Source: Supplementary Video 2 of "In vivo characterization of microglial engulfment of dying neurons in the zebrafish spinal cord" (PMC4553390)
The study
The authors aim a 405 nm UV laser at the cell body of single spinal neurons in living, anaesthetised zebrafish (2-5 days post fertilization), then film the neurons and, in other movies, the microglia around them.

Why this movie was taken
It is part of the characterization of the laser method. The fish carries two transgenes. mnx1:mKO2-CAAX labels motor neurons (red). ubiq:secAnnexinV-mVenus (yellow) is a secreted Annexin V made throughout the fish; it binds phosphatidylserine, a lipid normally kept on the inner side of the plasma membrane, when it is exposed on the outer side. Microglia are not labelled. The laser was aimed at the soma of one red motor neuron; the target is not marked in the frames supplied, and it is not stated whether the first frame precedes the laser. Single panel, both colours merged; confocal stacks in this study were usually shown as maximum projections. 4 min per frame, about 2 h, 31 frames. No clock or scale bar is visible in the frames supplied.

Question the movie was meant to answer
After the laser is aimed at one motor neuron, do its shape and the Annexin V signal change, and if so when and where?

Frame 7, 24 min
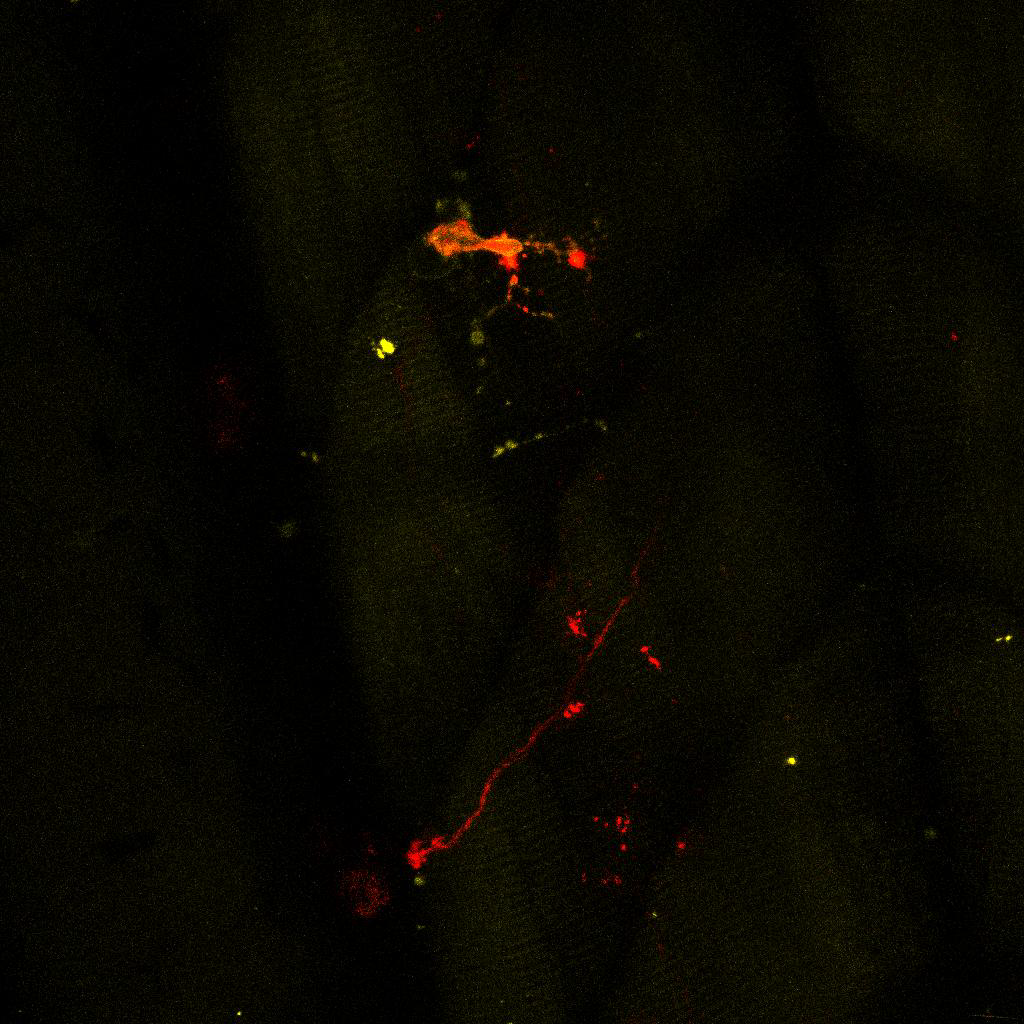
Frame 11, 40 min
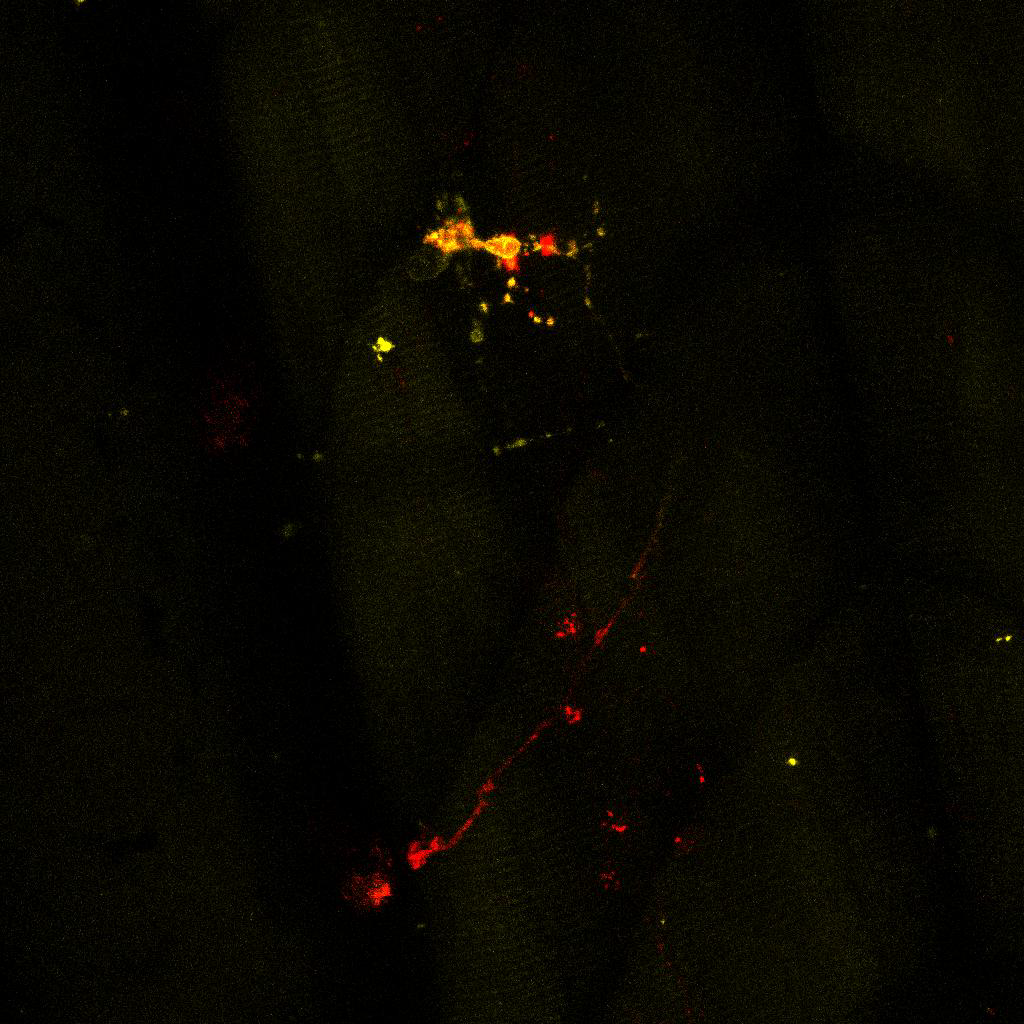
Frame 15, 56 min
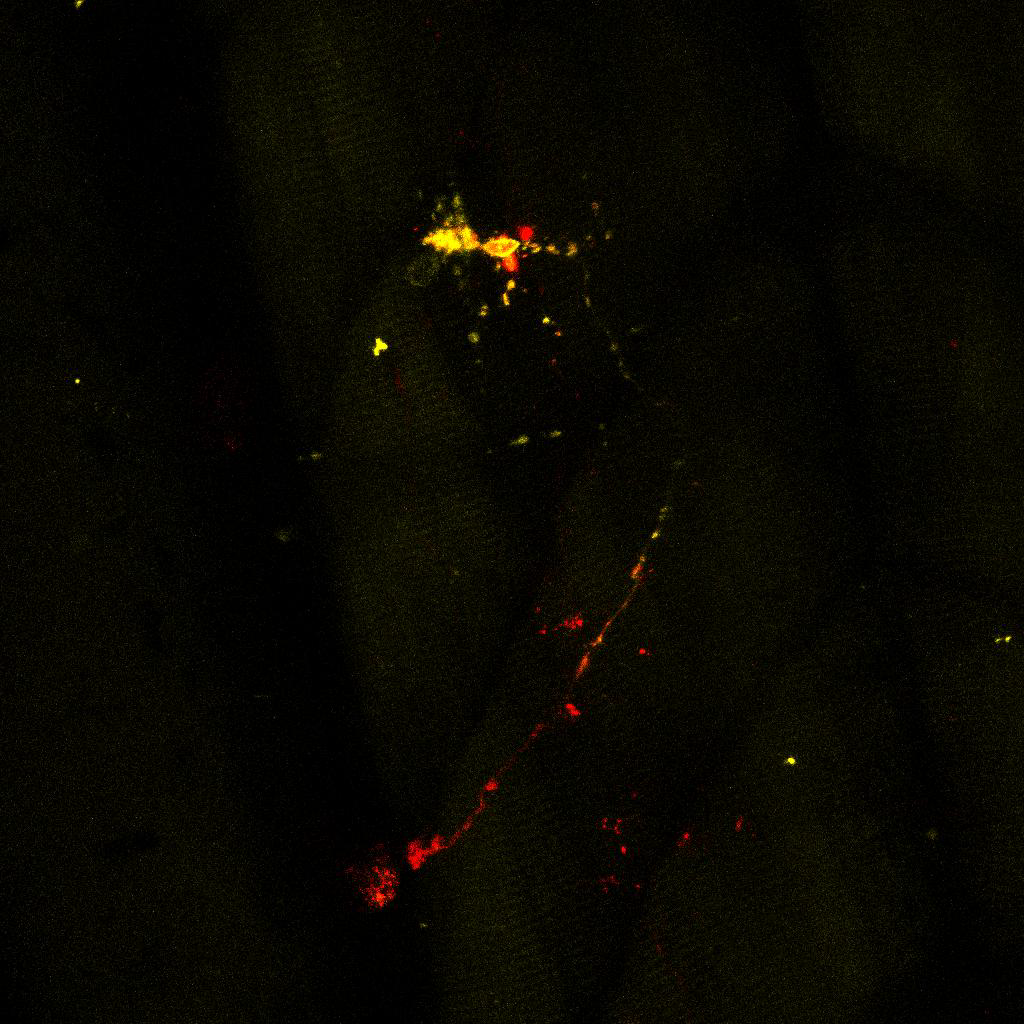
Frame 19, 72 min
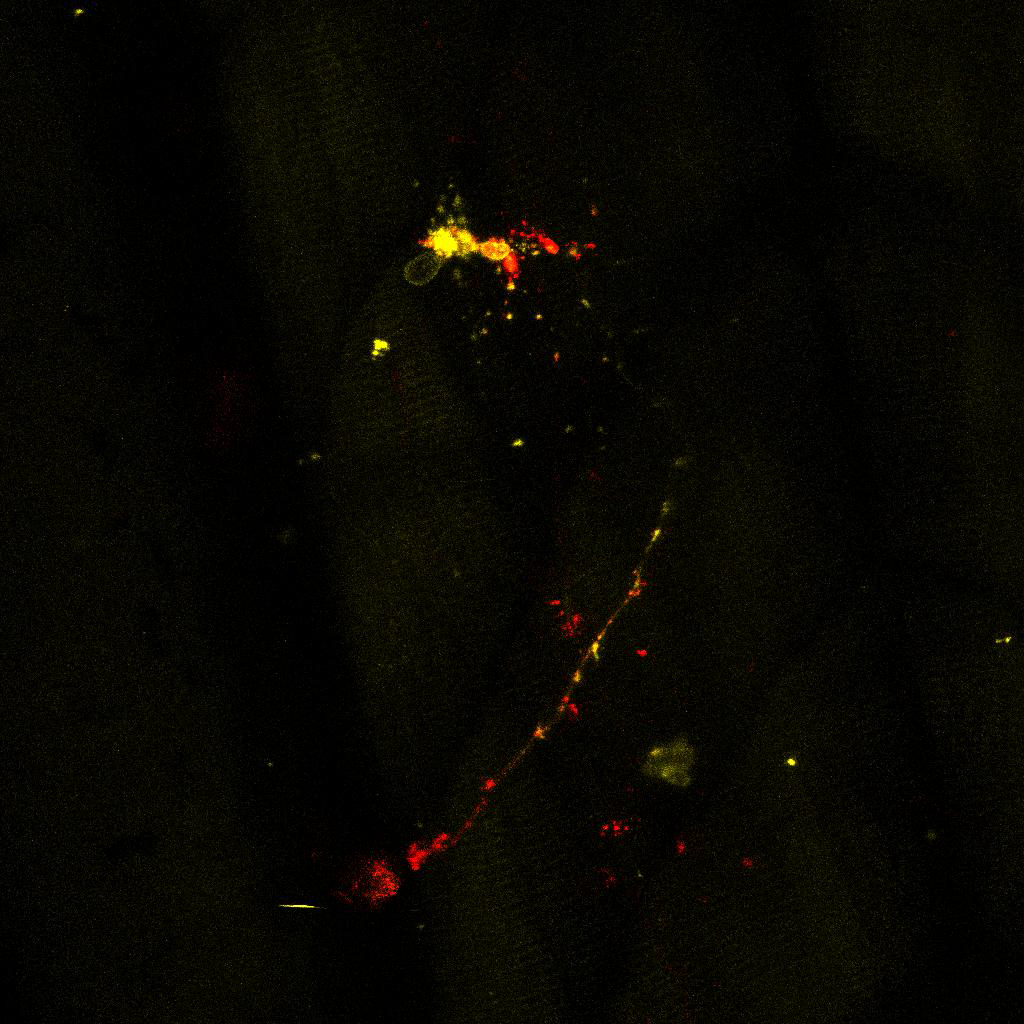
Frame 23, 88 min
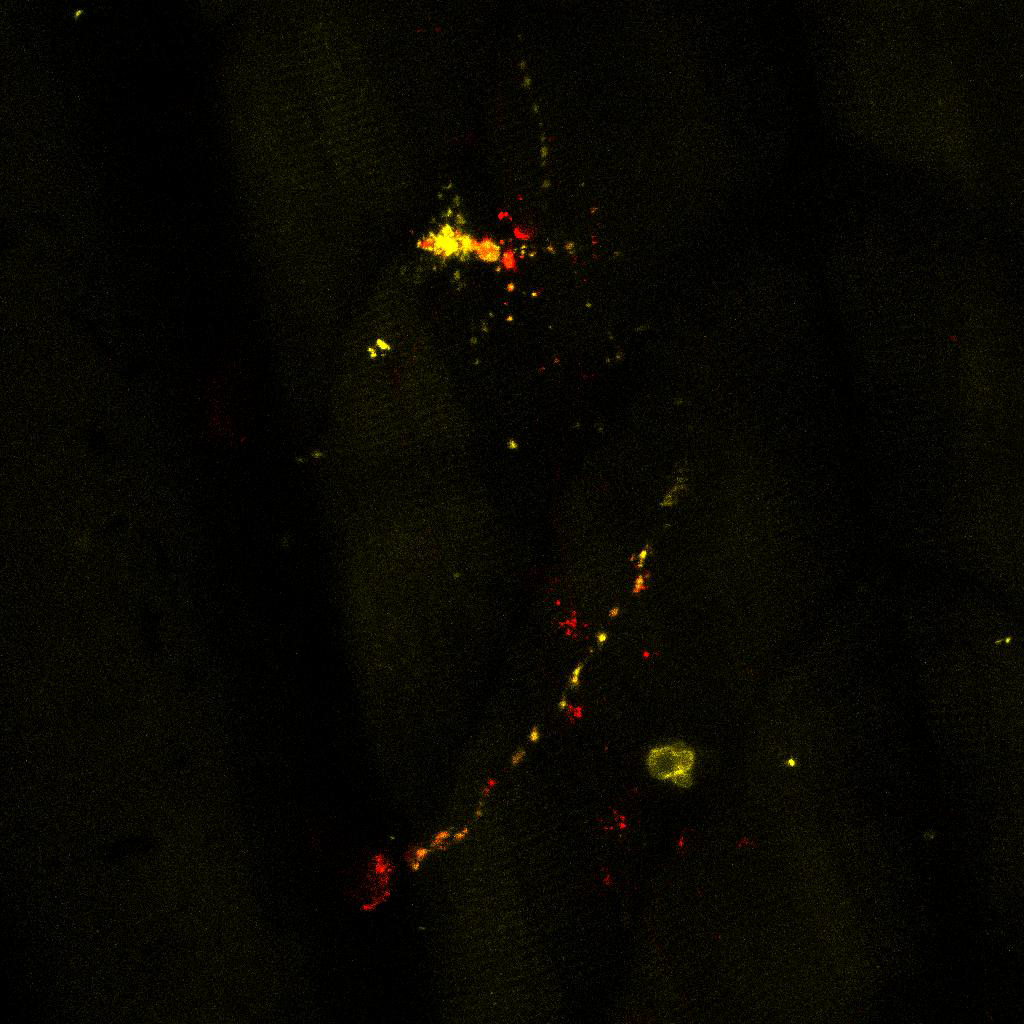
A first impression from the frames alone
Phosphatidylserine exposure creeps down the axon, nearly stalls beside a side cluster, then takes the whole last stretch within about one frame as the axon breaks. Seen: Annexin V reaches the top of the muscle-level axon by about 40 min and advances bead by bead through 56-72 min. It gains little ground from 72 to 80 min near the side cluster, then the remaining distal axon and its swollen end turn positive at 84 min. Gaps follow by 88 min. Established: phosphatidylserine exposure and axon fragmentation can be separated experimentally. Inference: there may be two regimes. One would be a slow front (calcium entry, energy loss or lipid spread) that slows at a possible branch point. The other would be a threshold collapse of the isolated distal part. This is one axon with no control, and detection limits could sharpen an otherwise gradual rise.

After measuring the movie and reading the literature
Death signal reaches the axon's end in steps
In one motor neuron whose cell body was hit with a laser, a surface "eat me" lipid signal moved down the axon unevenly, paused at a bead about 23 µm before the tip, and then first appeared along the whole last stretch within about one frame, shortly before gaps opened further up the axon.

What counts against the finding comes first. It rests on 1 axon of 1. The sudden last step is clear when I time the first detectable Annexin V, but not when I time half-maximum brightness. The top of the traced axon switched on just as evenly. The last stretch also broke last, not together with the rest, which speaks against a terminal collapse. No movie can test cause: there is no reporter of calcium, energy or membrane leakage.

What is seen: the lipid signal travelled down this motor axon from the cell-body side, unevenly. The top 27 µm or so became positive at about 36-41 min. The front moved on, stood still for about 8 min roughly half way, moved again at 60-72 min and stood still until about 76 min. The last 22 µm then became positive in 8 of 9 bins at 78-81 min, while the middle of the axon needed about 11 min per 100 px. Red label and nearby muscle did not change at 80 min, so focus or gain is an unlikely cause. Against a strict constant-speed model, so flat an ending has a probability of 0.01-0.05: suggestive, not decisive.

The first reader was right about the late pause and the quick ending. Two details were wrong. Distal signal begins at 80 min on an unbroken axon, one frame earlier than stated. The pause is not at the side cluster, which the front passed at about 62-66 min, but at a persistent bead about 23 µm beyond. The branch-point idea as stated therefore falls.

Lasting gaps appear at 84-92 min in the three upstream segments and at 96-112 min in the last one. Exposure precedes lasting breakage everywhere, by about 45-49 min at the top and 16-32 min at the end. One irregular process with pauses at beads explains this as well as two regimes, and I prefer it.

Video 1 cannot test Annexin. Its single GFP axon beads out of order, distal stretch before the shaft just upstream, but coarsely.

The source paper reports anterograde Annexin progression, and Fig. 4D-F brackets the last step; Fig. 5 and Fig. S1 add nothing on it. Zebrafish axons are known to break in saltatory, synchronous or distal-first patterns, and travelling lipid exposure is known in retinal neurons. What remains is a measured example from one axon.

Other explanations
(a) One irregular, saltatory process with pauses at beads. For: two pauses, flat onset at both ends. Against: little beyond the distal slope itself. About 0.5, and now preferred to two distinct regimes.
(b) Constant-speed front sharpened by detection limits. For: linear fit r = 0.97, residual about 4 min; half-maximum slopes alike. Against: first-detection slope, P 0.01-0.05 on the strict null. About 0.2.
(c) Distinct terminal collapse. For: green rises fast at 80-84 min. Against: last stretch breaks last; another flat window elsewhere. About 0.2.
(d) Focus, gain or bleed-through. Against: red and muscle steady, drift a few px, no repeated frames. About 0.05.
(e) Annexin entering a leaky membrane rather than lipid flipping. No permeability dye; not excluded, can accompany (a) or (c).
(f) Stall at the side cluster. Rejected: the pause is about 23 µm beyond it.

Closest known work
NEAREST: PMC3780720 (opened, passages): severed zebrafish lateral-line axons break distal region first (n=6); over 500 µm, synchronously in some and "saltatory" in others. Same: stepwise or out-of-order progress in zebrafish. Differs: fragmentation not PS, sensory axons, axotomy.
PMC8448818 (opened, passages): cites the authors' earlier retinal ganglion cell work, a wave of PS externalization travelling both ways from the injury, before visible degeneration. Same: travelling PS. Differs: cells, injury, no pauses in the passages read. The original was not found or opened.
PMC6214901 (opened, passages): PS exposure can be decoupled from degeneration in culture. Differs: fixed time points, no front.
PMC549193 (opened, passages): fragmentation wave at least 24 mm/h in mouse nerve. Differs: no PS, about 200-fold faster.
LEFT AS NEW: pause positions, speed of about 2 µm/min, and near-synchronous first detection over the last 22 µm for a PS front in a live zebrafish motor axon, in 1 axon.

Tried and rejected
My first report said the whole axon breaks nearly together and that the Annexin lead at the tip is only 4-12 min; the lasting-gap test contradicts both, so they are withdrawn. Its P of 0.0006 is replaced by 0.01-0.05. Stall at the cluster: rejected by position. Focus, gain, bleed-through: references steady. The first jitter null was distorted by the dim bin; results with and without that bin are now given. The first Video 1 trace ignored drift and was replaced. Half-maximum timing was tried and does not show the late step.

